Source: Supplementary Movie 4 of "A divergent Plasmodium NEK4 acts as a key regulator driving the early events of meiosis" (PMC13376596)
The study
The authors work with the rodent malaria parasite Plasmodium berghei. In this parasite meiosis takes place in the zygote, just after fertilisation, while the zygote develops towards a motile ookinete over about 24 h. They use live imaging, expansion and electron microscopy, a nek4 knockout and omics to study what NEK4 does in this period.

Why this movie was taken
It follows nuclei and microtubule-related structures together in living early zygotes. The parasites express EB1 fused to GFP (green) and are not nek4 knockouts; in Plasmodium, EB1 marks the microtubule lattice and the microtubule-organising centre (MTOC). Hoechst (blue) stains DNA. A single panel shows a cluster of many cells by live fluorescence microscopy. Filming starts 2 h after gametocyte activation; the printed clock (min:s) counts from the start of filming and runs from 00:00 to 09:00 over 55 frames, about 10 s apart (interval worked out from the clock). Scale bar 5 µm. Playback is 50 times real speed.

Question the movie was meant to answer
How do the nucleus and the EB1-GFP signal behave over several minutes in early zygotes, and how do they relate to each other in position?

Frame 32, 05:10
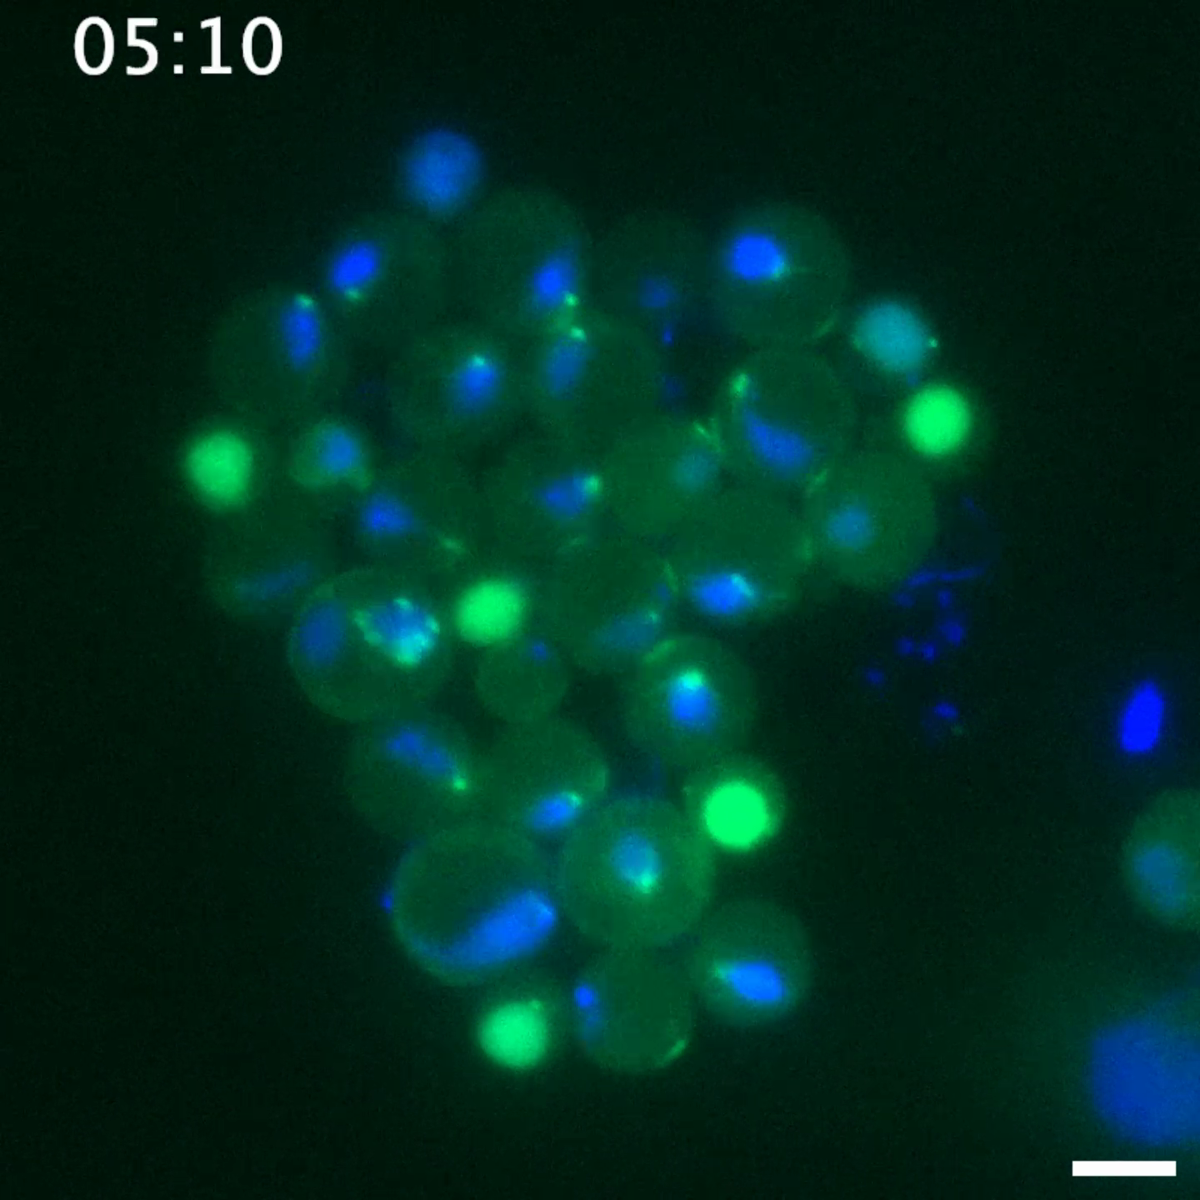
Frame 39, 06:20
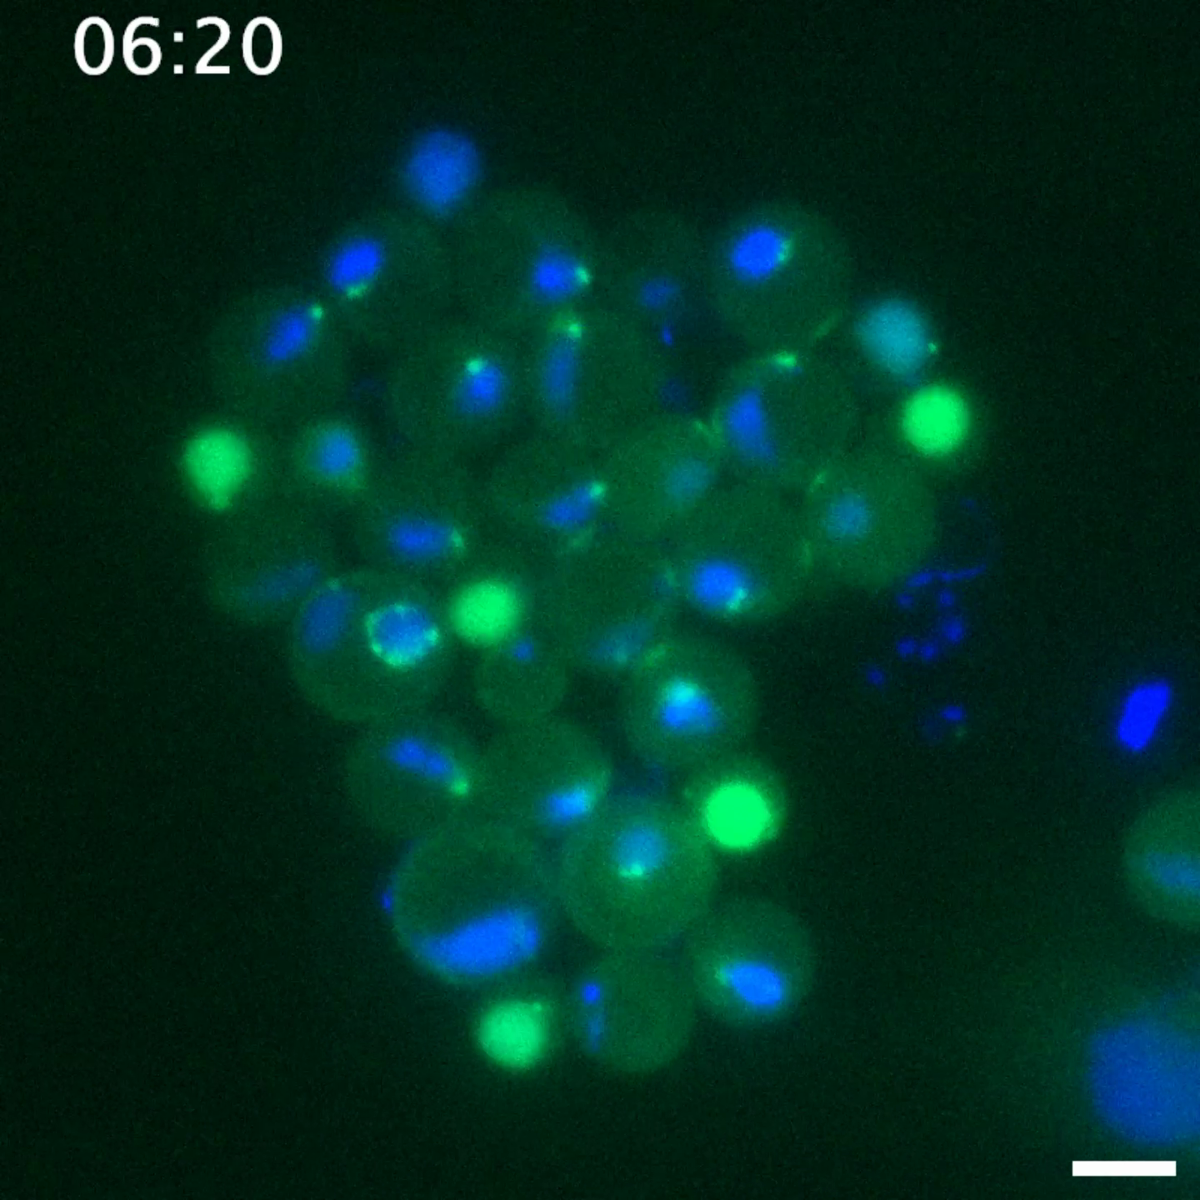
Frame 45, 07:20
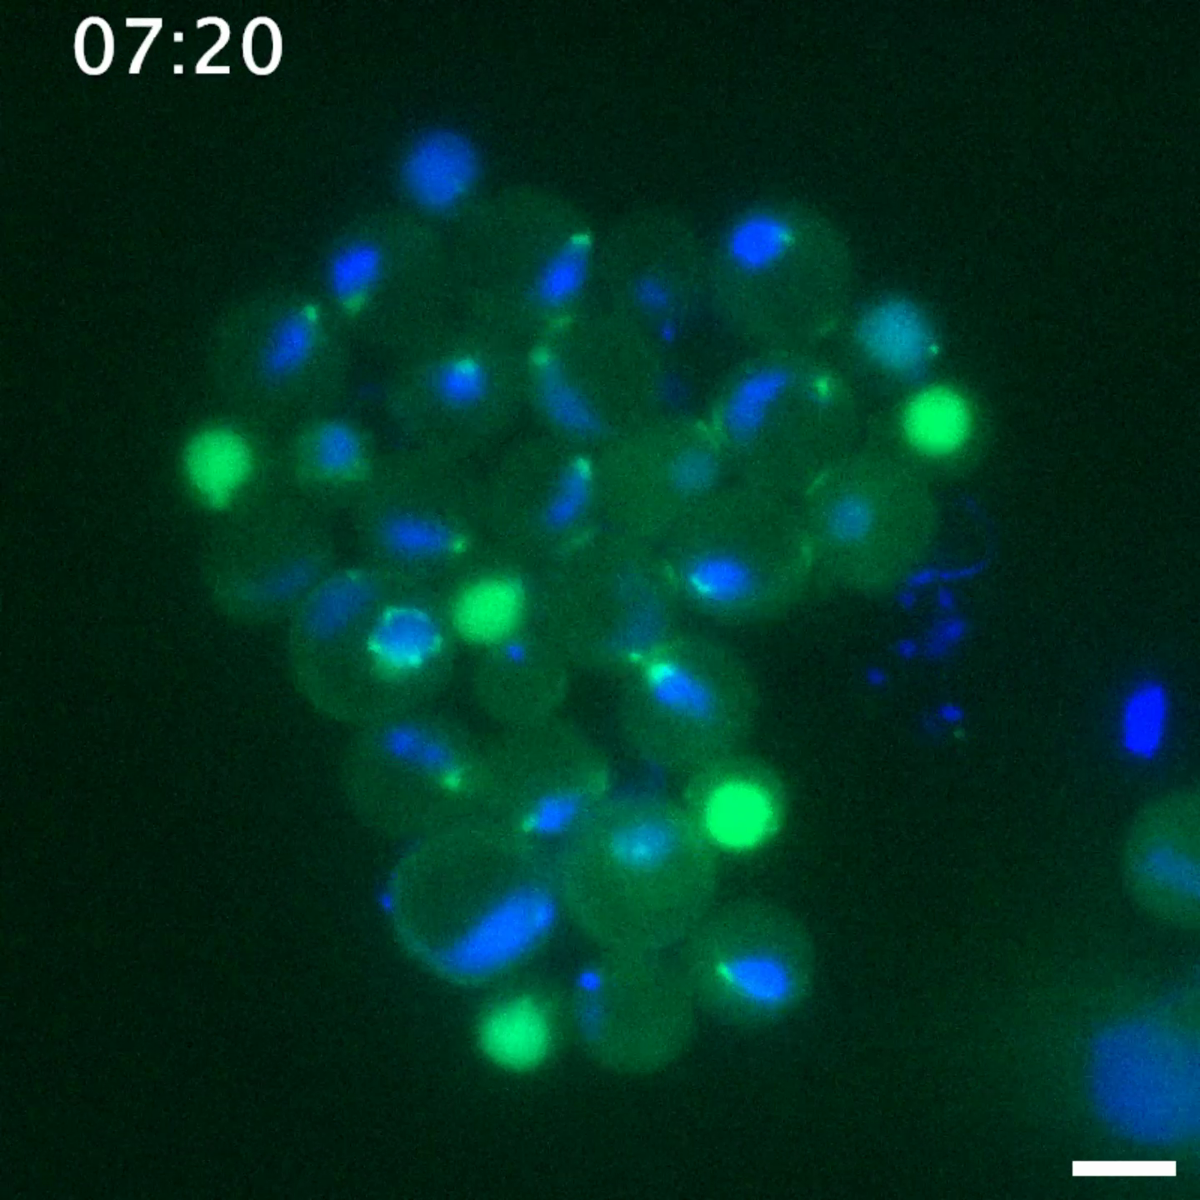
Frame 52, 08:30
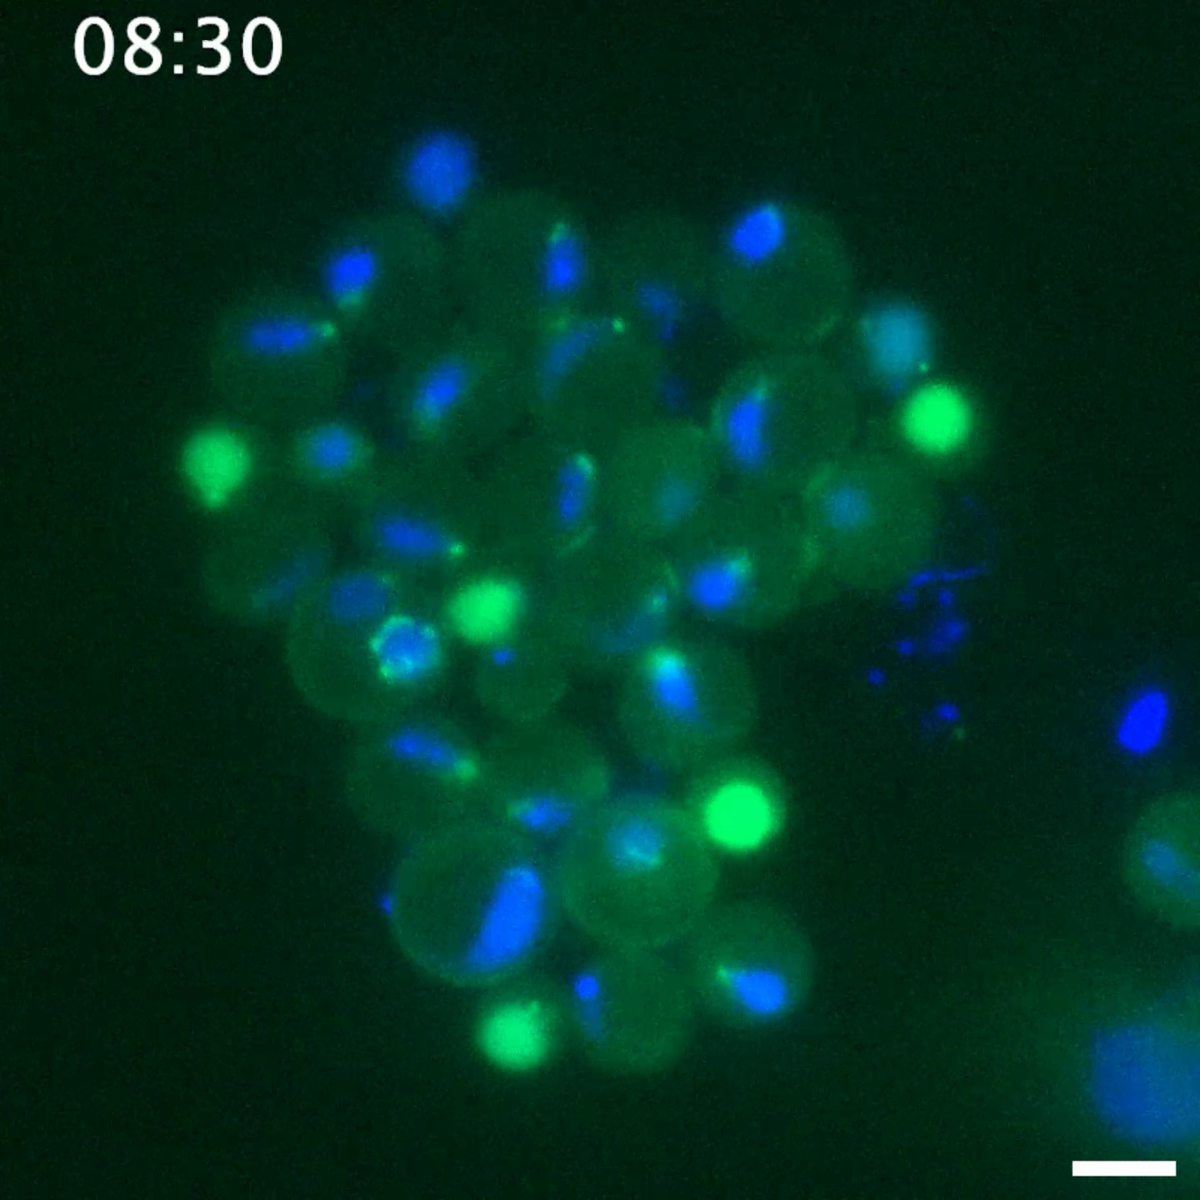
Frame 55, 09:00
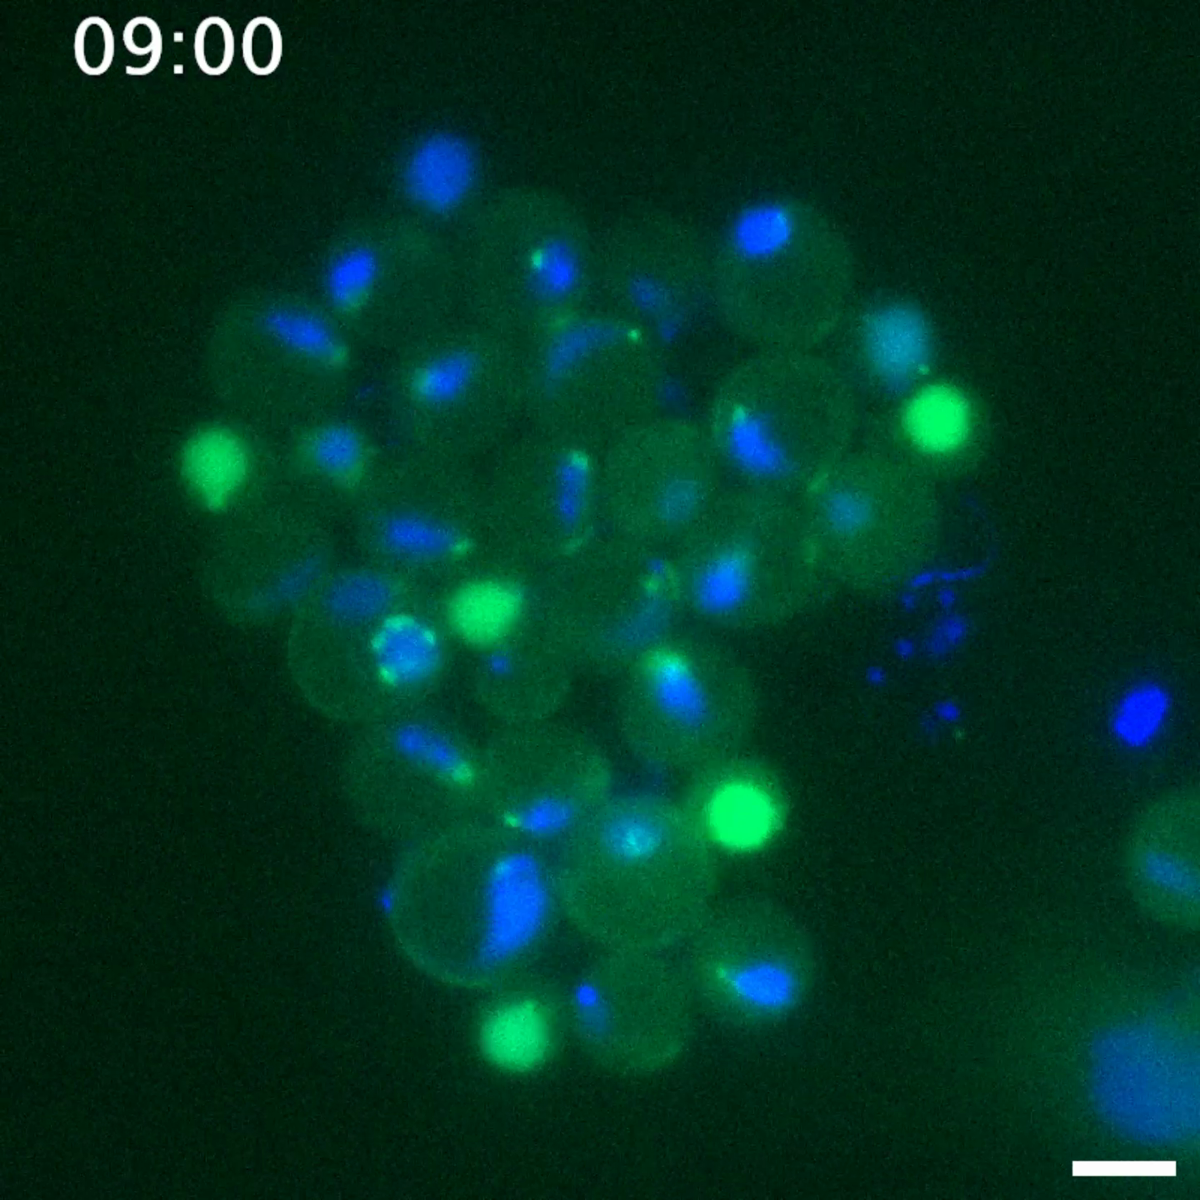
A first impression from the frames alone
A second zygote's EB1 focus goes nearly all the way round its own nucleus in a little over two minutes. Frames show: the focus stays on the right side of the nucleus for much of the first six minutes, then between about 06:10 and 08:30 appears successively at the right, bottom, left, top and upper right. The nucleus stays compact and shifts little. The notes mention parts of this path but not that together they make almost one revolution. Inference: either the nucleus spins in place with an attached MTOC, or the MTOC slides over the envelope; these imply different linkages. It differs from the upper-right zygote, where the nucleus is carried round the cell.

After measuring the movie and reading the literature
Nuclear marker nearly circles a parasite nucleus
In one newly fertilised malaria parasite, the bright spot marking the microtubule-organising centre swings about 280 degrees around a nucleus that shifts by less than its own radius, in 2 min 20 s; 2 of 9 other usable cells, and the cell in the authors' own figure, also make swings this large.

What would decide the question, a second nuclear landmark in 3D, is not in this movie, and the substitutes I could run were equivocal. So the path is shown and its mechanism is not.

After fertilisation the malaria parasite begins meiosis inside a round zygote. The authors show that the nucleus moves at this stage with an EB1-GFP focus, taken as the microtubule-organising centre (MTOC), at its leading tip. In the zygote examined here, from 06:10 to 08:30, the focus goes from the right of the nucleus through bottom, left and top to upper right: 283 degrees clockwise, visible in every frame. The nuclear centroid ranges over only 0.84 by 0.41 um while the focus travels 6.5 um near the nuclear edge. Whole field and nearby peripheral arcs stay still, so neither drift nor cell rotation explains it. The first reader's lead-in was partly wrong: the focus began at lower right or bottom, swung counter-clockwise, then reversed.

How common is it? Of 16 zygotes tracked, 10 tracks were usable. Three reach 270 degrees or more, two of them within 2 min 20 s; seven do not. Only in this cell is the nucleus nearly in place; in cell 14 it shifts by 1.38 um. The authors' own example, in Fig. 2b and Movie 5, swings about 300 degrees in four minutes, with the nucleus also carried along the cell edge. All these cells come from one recording.

Is the nucleus turning, or is the MTOC sliding over it? The nucleus generally stretches toward the focus, with a median mismatch of 19 degrees in the window. Against a simple turn, DNA image registration recovers only 115 to 228 of 323 degrees, depends on cross-talk correction, and fails where the nucleus is nearly round. Against towing, the nucleus does not move toward the focus in this cell. The focus dims after frame 49, so some tilt out of plane is likely. I favour a turning nucleus with an attached MTOC, at about 60 percent.

The paper reports the movement and traces a near-full turn, but in the passages and figures I opened it does not measure turning; its counts and models speak of moving nuclei and horsetail-like motion. Rotating meiotic nuclei are known in mice and Drosophila. What remains is one measured cell: a new case of a known kind, of modest interest. Fast z-stacks with a kinetochore tag would decide: a constant angle between tag and focus means turning, a fixed tag means sliding.

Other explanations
1. MTOC slides over the envelope of a non-turning nucleus, which changes shape to point at it (about 22%). For: DNA registration recovers only a third to two thirds of the focus rotation; the nucleus is near round while the focus passes the bottom. Against: the long axis tracks the focus before and after. Not excluded, because a fluid nucleus pulled at one point would look the same.
2. 3D tilt or precession seen in projection as the main cause (about 15%; some tilt is almost certain). For: at frames 32-34 the focus is 0.6-0.9 um from the centroid, and it dims from frame 50. Against: in frames 38-49 it stays in good contrast near the nuclear rim and its projected path winds around the centroid, which simple tilting through the focal plane does not give. No z-stack exists to settle it.
3. Artefact: drift, cell rotation, spliced frames or tracker hopping (about 3%). Against: stationary landmarks, no abrupt jump in frame differences, every frame from 36 to 55 inspected, a second tracker agrees.

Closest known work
Nearest: PMC13376596 (opened; the source). Same movement, and Fig. 2b traces a similar swing in another cell. Left as new: the measured swing in this cell, with the nucleus nearly in place, and the counts.
PMC9140367 (opened, passages): review stating that in some cases the meiotic nucleus rotates, oscillates or translocates, citing Drosophila microtubule-driven nuclear rotations, mouse spermatocytes and fission yeast horsetail. Same kind of event, other organisms.
PMC4263375 (opened, passages): mouse spermatocytes show nuclear rotation through prophase I, but Figure 5 is titled stable MTOC positioning during rapid chromosome movements; here the MTOC focus itself moves.
PMC10499817 (opened, passages): Plasmodium ARK2 and EB1; ARK2 foci in zygotes separate over hours; no fast orbiting in the passages read.
PMC12776498 (not opened; search result): preprint of the source paper.

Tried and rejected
- Large swings being unique to this zygote: rejected; cells 9 and 14 also exceed 270 deg. But 7 of 10 usable tracks do not, so it is not general either, and the nearly stationary nucleus is seen only in cell 4.
- Exclusions: tracks of cells 10, 16, 21 and 32 jumped to other objects, and 5 and 18 had steps over 100 deg. Cells 9 and 14 were checked on denser overlays, cell 4 on raw frames, the rest every fourth frame. The 10 are tracks from one recording and not a random sample.
- First automatic tracking of Movie 5 lost the focus; redone with hand-seeded positions at 13 frames.
- Nucleus towed toward the focus in this cell: not supported.
- Rotational registration recovers imposed rotations of 20 and -35 deg but on real frames depends on cross-talk correction, so it does not decide spin versus slide. 90-141 blue pixels are saturated in sampled frames 38-50.
- Orbit as travel round the cell: depends on the assumed cell centre. Three eye-estimated centres give a net turn of only -10 to -31 deg, a fourth, closer to the nucleus, -263 deg. Not decided.
- A check failed and a check returned nothing; neither is used.

